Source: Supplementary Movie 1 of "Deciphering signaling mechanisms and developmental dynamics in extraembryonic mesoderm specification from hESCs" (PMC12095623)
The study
The authors treat human embryonic stem cells in culture with signalling molecules to turn them into extraembryonic mesoderm-like cells, and study which signals and intermediate states are involved.

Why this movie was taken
It follows a reporter for MESP1, a primitive streak marker gene, during differentiation. Primed H9 human embryonic stem cells carrying a MESP1-mTomato knock-in were seeded as single cells on Matrigel in CBA medium (CHIR99021, which activates WNT signalling, plus BMP4 and Activin-A). The medium was refreshed 24 h after seeding and imaging then began. One panel: bright-field (grey) merged with mTomato fluorescence (red/orange), which reports MESP1 expression. Confocal time-lapse, 10x objective, one image every 5 h for about 4 days; the printed clock runs from 24 h to 119 h. The file has many more frames than a 5 h interval would give, so frames are probably repeated or blended. Scale bar 100 µm.

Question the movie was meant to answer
How does the MESP1 reporter signal behave over the days of CBA treatment, in which cells and when?

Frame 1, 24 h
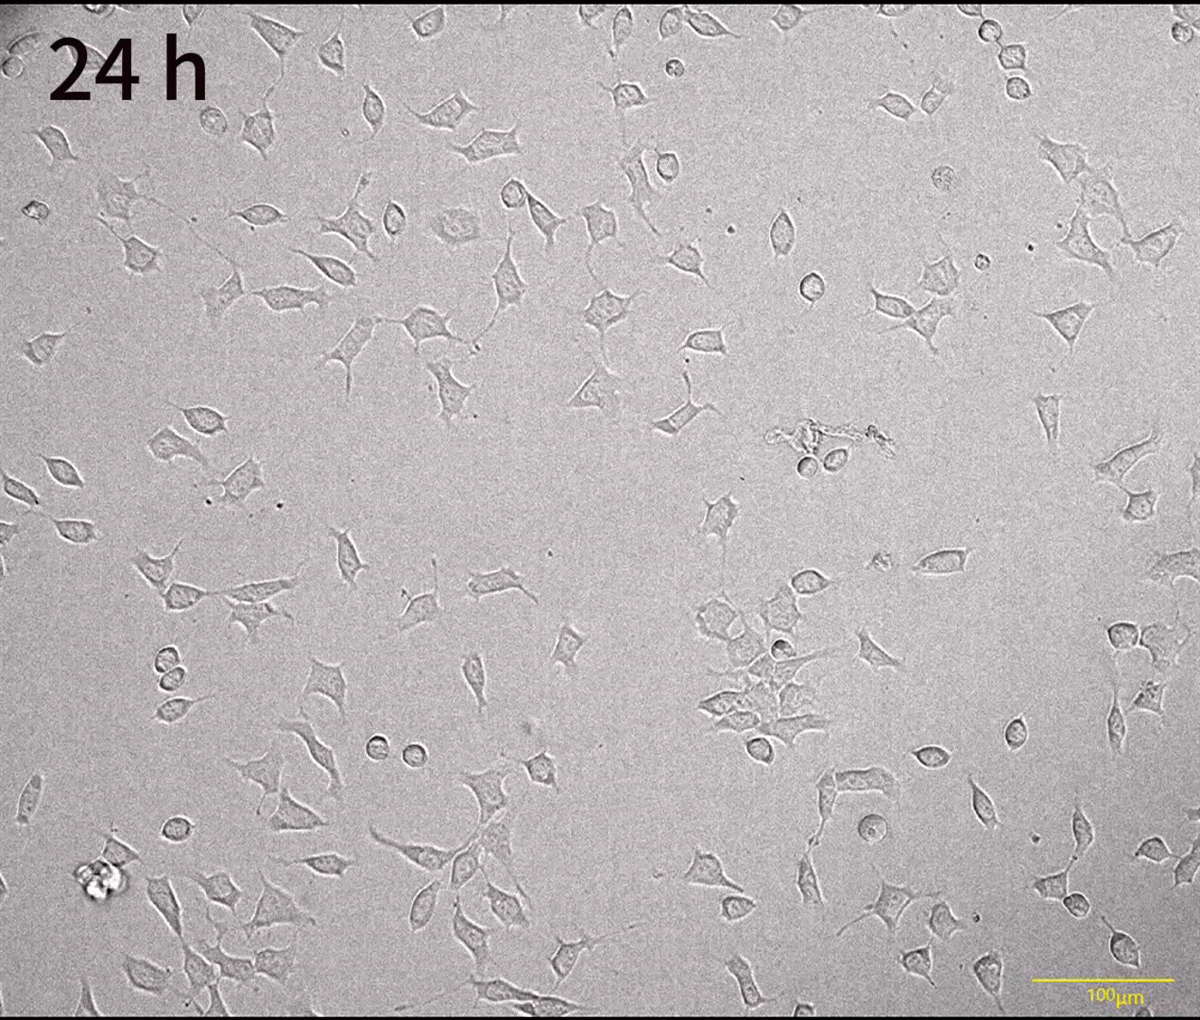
These are human embryonic stem cells being pushed out of pluripotency by three signals. CHIR99021 inhibits GSK3, so β-catenin accumulates as if WNT were present; BMP4 acts through SMAD1/5, and Activin-A through SMAD2/3. In other work, this combination resembles the signalling around the primitive streak: it induces TBXT and EOMES, which in turn activate MESP1, normally briefly, as cells lose epithelial character and enter mesoderm. Here mTomato is knocked in at MESP1, so the movie can show which cells pass through a streak-like state on the way to extraembryonic mesoderm-like fates, and when. The reporter lags transcription because the protein must fold and mature, and it may outlast it.

After a day in CBA, no cell shows detectable mTomato, so MESP1 is either still off or too recently activated to see. The cells have attached to Matrigel and mostly remain separate, spindle-shaped or stellate, with thin processes that sometimes touch a neighbour; one small group has packed together. Primed stem cells usually form tight epithelial colonies, but this scattered form may reflect single-cell seeding as much as an early epithelial-to-mesenchymal transition. A few round cells, some paired, are probably dividing or poorly attached; a still image cannot distinguish these.

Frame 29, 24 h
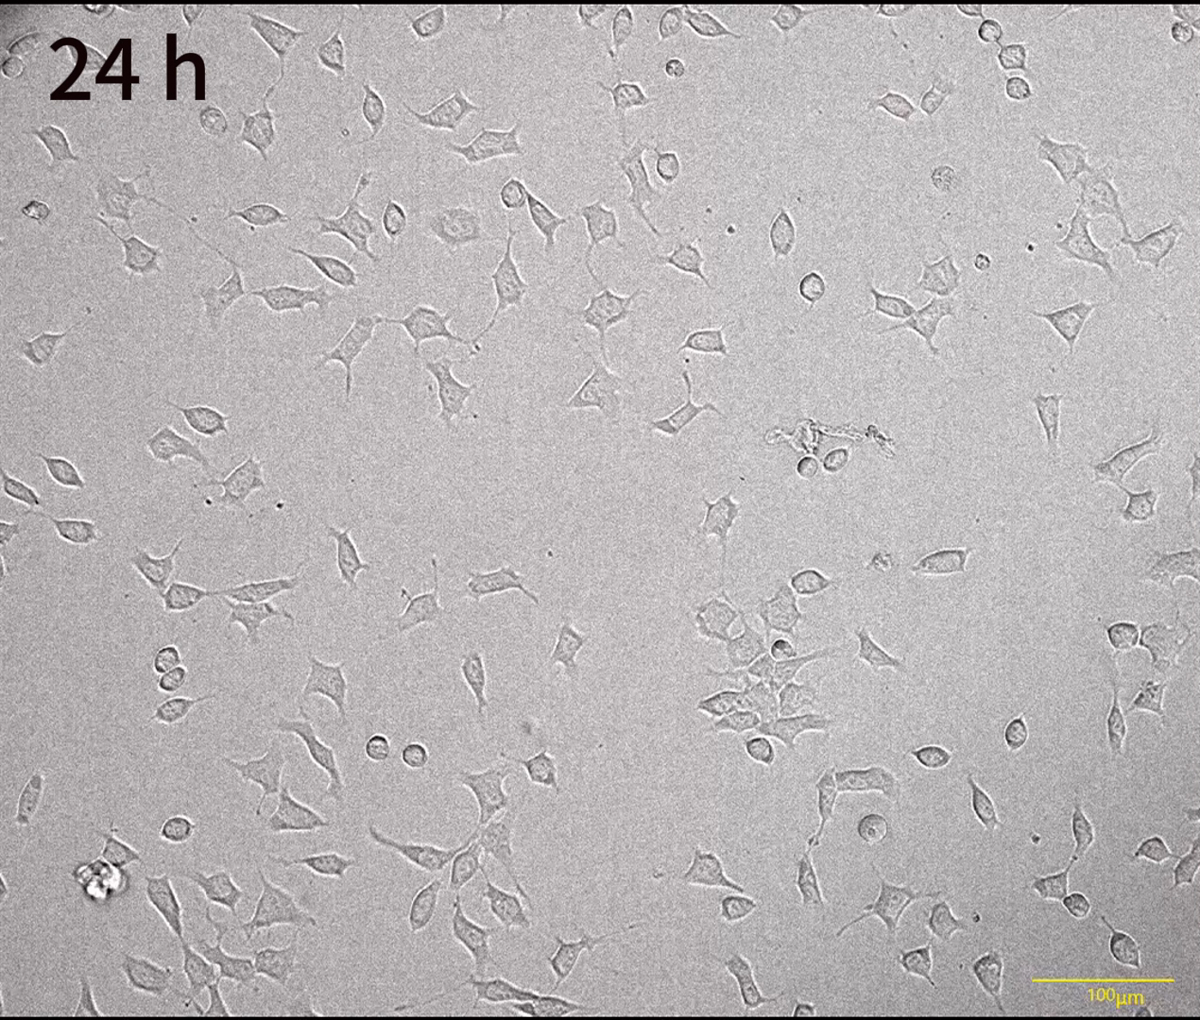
The culture has not advanced: every cell keeps its exact position, outline and processes, and the clock still reads 24 h, so this is the same time point held on screen, not a pause in the cells' behaviour. Living cells this sparse, spread on Matrigel, would normally shift their protrusions within minutes, so their stillness says nothing about motility, and the rounded pairs still cannot be sorted into dividing or loosely attached cells.

MESP1-mTomato remains undetectable in both the scattered cells and the packed group, which is the same single measurement and not added evidence that the gene stays off. The next real sample should come about 5 h later, long enough for cells to migrate or divide, and for newly made mTomato to begin accumulating if MESP1 has been switched on.

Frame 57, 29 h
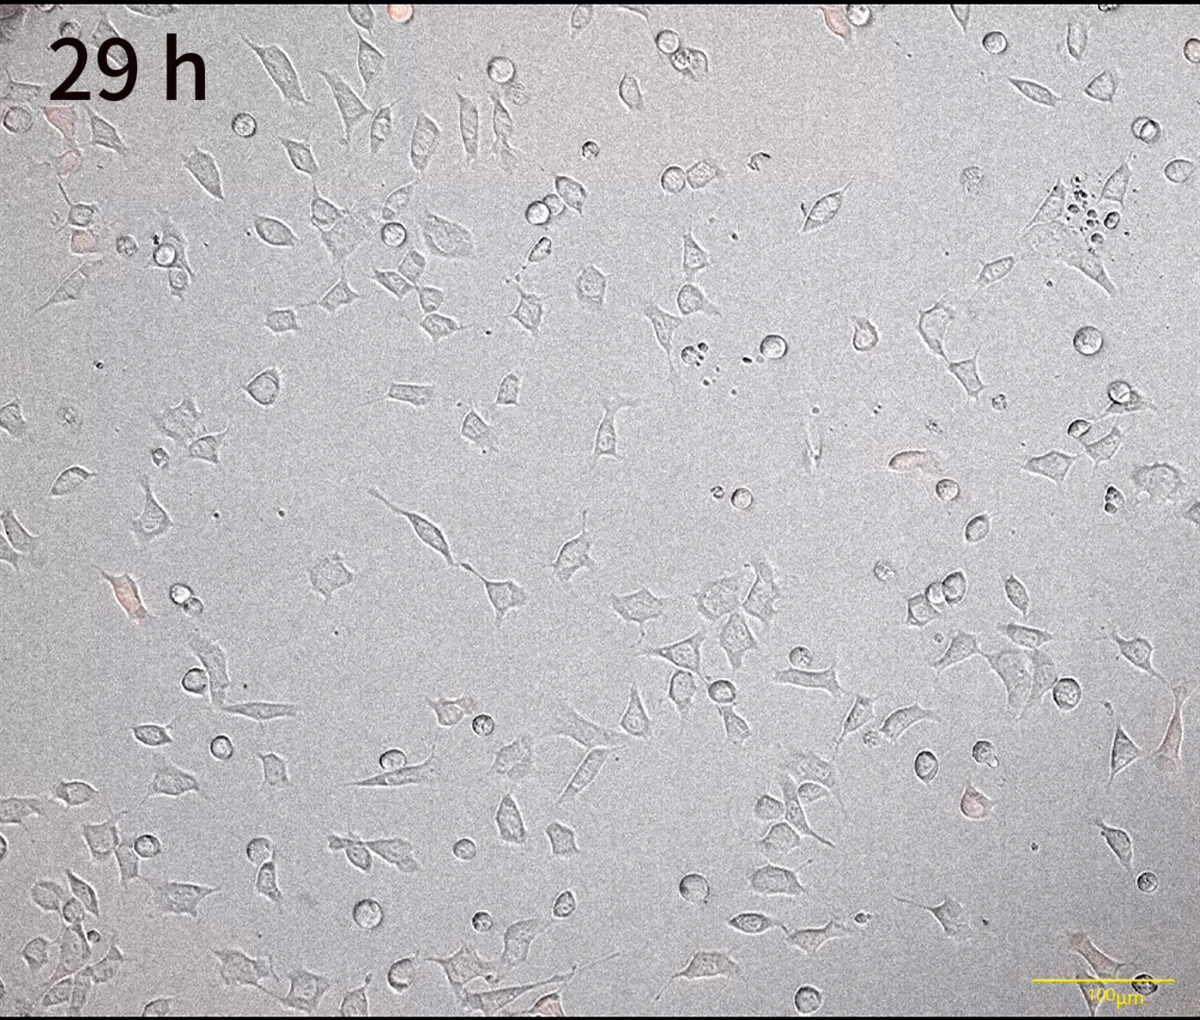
A minority of the cells have now entered the MESP1-expressing, streak-like state: about ten of well over a hundred show faint mTomato, while the rest remain dark. Because the reporter needs time to be made and mature, these cells probably switched the gene on several hours ago, perhaps before imaging began. All cells share the same CHIR, BMP4 and Activin-A, so the patchy onset points to differences between cells, possibly in cell-cycle phase or in how far TBXT and EOMES have risen. The positive cells include spindle-shaped, spread and rounded ones, mostly scattered, so neither a particular shape nor crowding is needed to begin.

The cells have rearranged too much over 5 h to be matched one by one, and the packed group is no longer recognisable as a compact cluster, which fits motile, mesenchyme-like behaviour, though a field shift could contribute. Rounded cells look more numerous, and small beads beside some spread cells suggest apoptosis.

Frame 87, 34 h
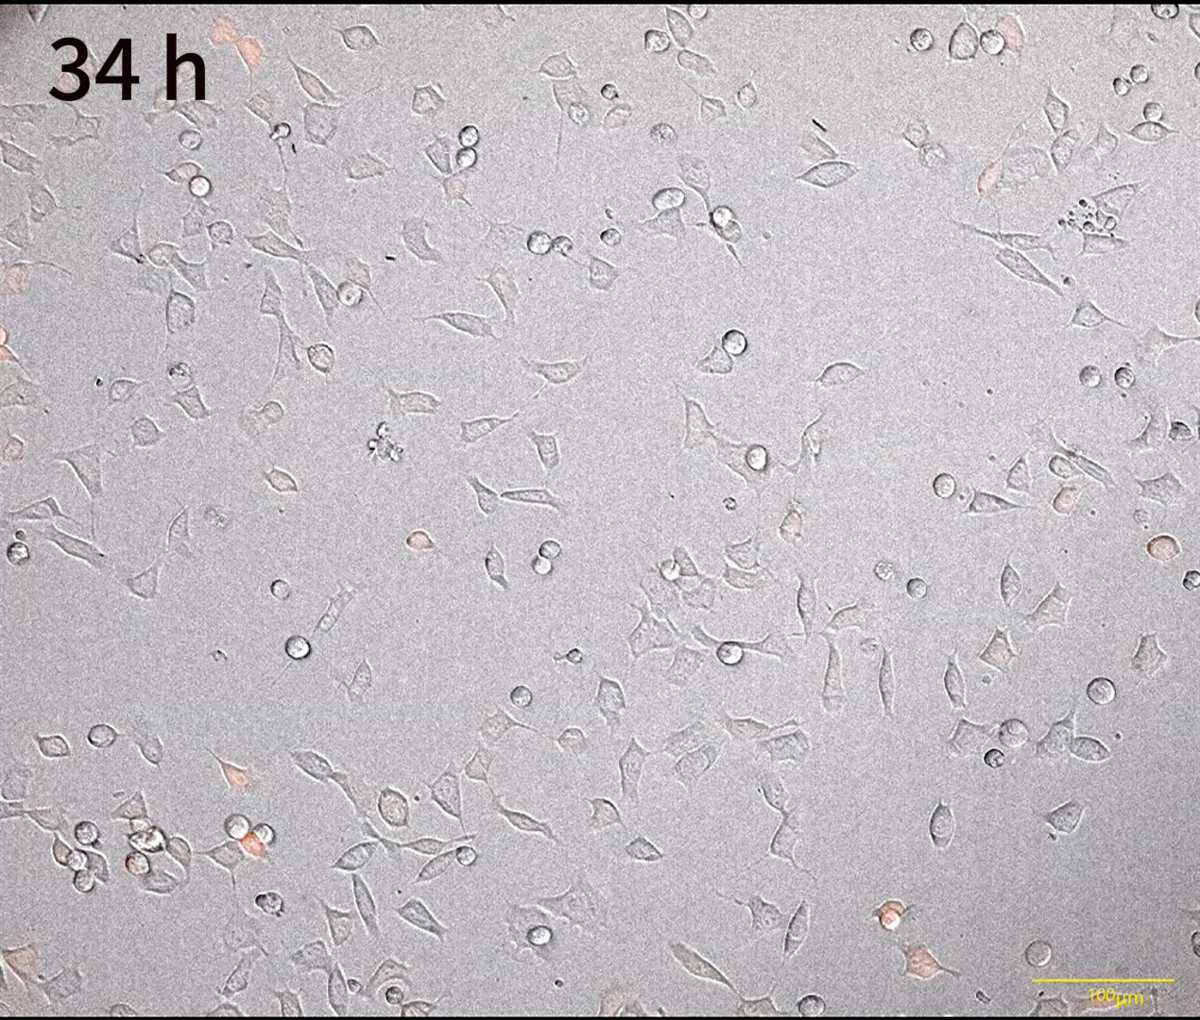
More cells are entering the MESP1-expressing state, and some early ones have probably built up more reporter: roughly 25 to 30 now show mTomato, up from about ten, and the brightest clearly exceed anything at 29 h. Most cells are still dark, so activation is spreading cell by cell rather than as a synchronous switch. Positive cells again include spindle, spread and rounded forms, mostly among dark neighbours. One adjacent pair is positive in both cells; these could be sisters that inherited the same state, or neighbours that met by chance.

The cells have again moved too far to be matched individually, yet a patch of debris and a granular rounded body have stayed almost in place. This argues against a large field shift here and supports real migration, as expected of mesenchymal cells on Matrigel. A fresh cluster of small beads in a previously open area is probably an apoptotic cell, so some loss accompanies differentiation.

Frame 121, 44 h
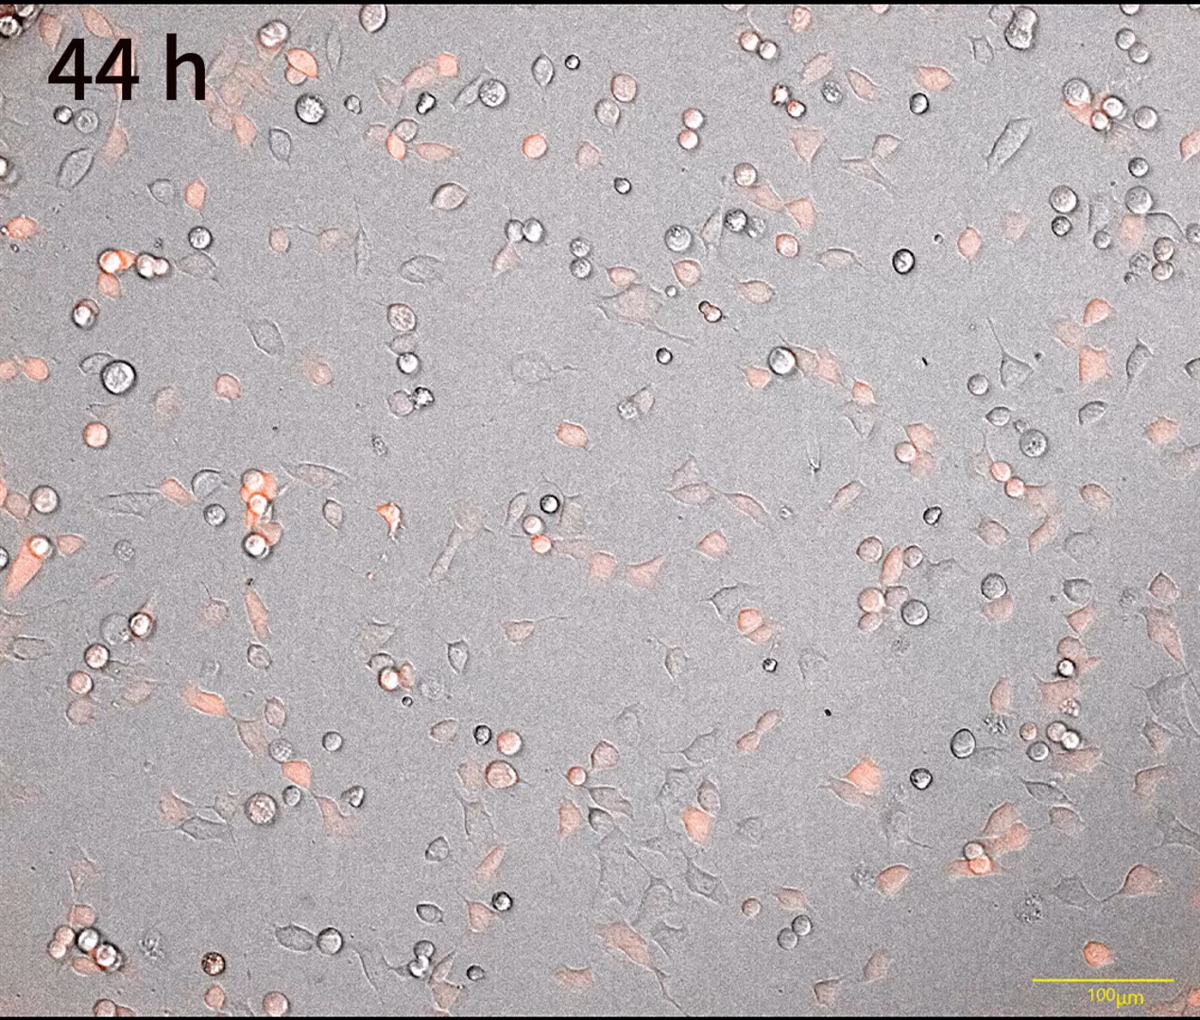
MESP1 activation has gone from a minority event to a majority one: about 30 cells showed mTomato at 34 h, roughly 110 at 39 h, and about 170, probably more than half the cells, at 44 h. Dark cells still sit beside positive ones, so this is not just a brighter display. The pattern fits most cells being competent to respond but crossing the threshold after different delays, rather than a small predisposed subset. Division of positive cells could add to the count, though reporter persistence means not every positive cell need still be transcribing MESP1.

Mainly between 39 and 44 h, many cells also drew in their processes and became compact or round, about doubling the number of round cells. Both reporter-positive and dark cells did so, in roughly equal shares, so rounding does not simply follow MESP1. It could reflect mitosis, weakened adhesion to Matrigel or stress; granular remnants suggest some death. The brightest signal is often in rounded cells and tight clusters, where greater thickness may exaggerate expression.

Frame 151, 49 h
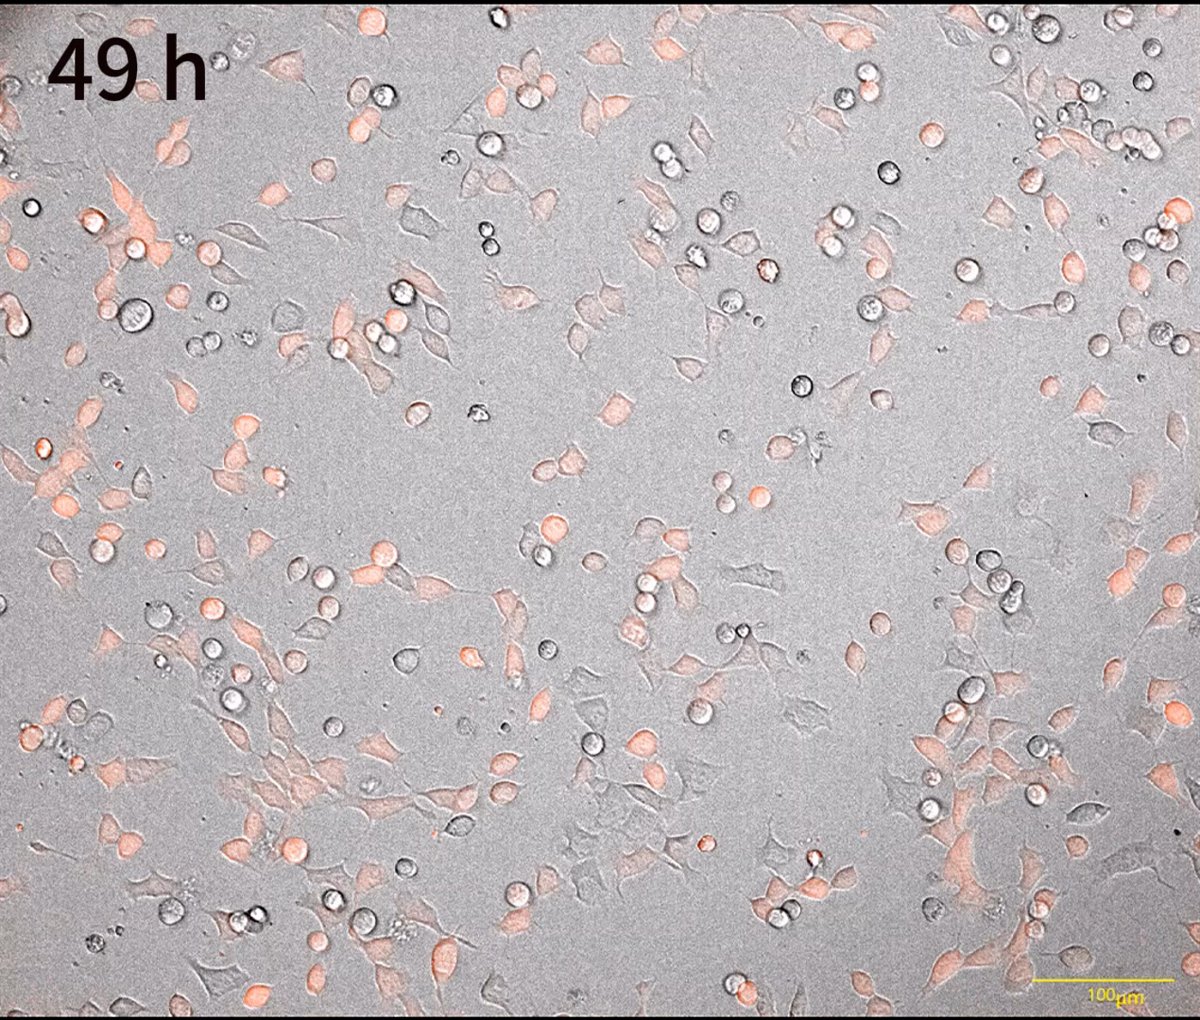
Most cells are now in, or have recently passed through, the MESP1-expressing state: mTomato marks perhaps two-thirds or more, up from a little over half at 44 h. Labelled cells rise from about 170 to 220, and the typical labelled cell is also brighter, by about a quarter, with nearly twice as many strongly labelled ones. Cells that responded early are therefore probably still accumulating reporter while late responders join them, and synthesis is outpacing dilution by division. The remaining dark cells include rounded ones and a flat, stellate group; thickness alone therefore does not create the signal, though thinness could hide some in flat cells.

Positive cells are also gathering into loose chains and patches, many spread and touching through short processes. Round cells are no more numerous than at 44 h, so the rounding did not lead to wholesale detachment. Migration, sister cells staying together or adhesion could each build these groups. Small, intensely labelled dense bodies are probably dying cells that had expressed MESP1, so this state does not ensure survival.

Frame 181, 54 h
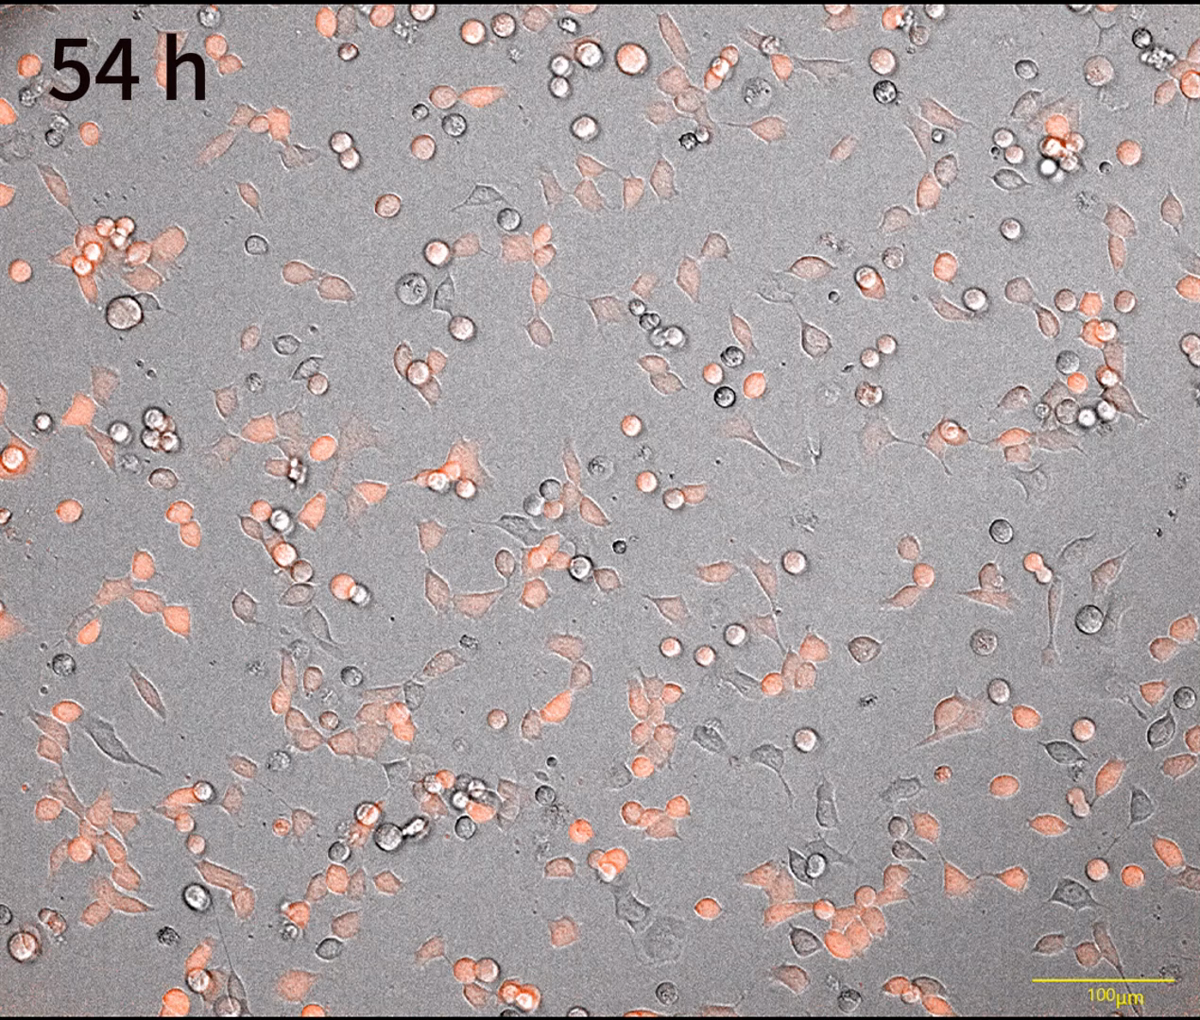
MESP1-mTomato is still accumulating. Positive cells make up roughly three-quarters, labelled cells have risen from about 220 to 250, and the typical one is about a tenth brighter than at 49 h. The darker bright-field background exaggerates this in the merged view, but the reporter signal rises by itself, so synthesis is still outpacing dilution by division and turnover, though by less than between 44 and 49 h. Stable mTomato could still be maturing after transcription has slowed, so this is not proof that MESP1 itself is rising.

Positive cells are also staying together. One labelled patch persists beside what looks like the same large round cell, dark at 49 h and faintly labelled now, with several bright rounded cells on or against the patch; elsewhere compact labelled groups have formed. Cell–cell adhesion or sisters remaining together could hold such groups; the rounded members may be dividing or loosening. Dark spindle and stellate cells persist among positive neighbours, so some well-spread, apparently healthy cells have delayed activation, lost the reporter or never responded.

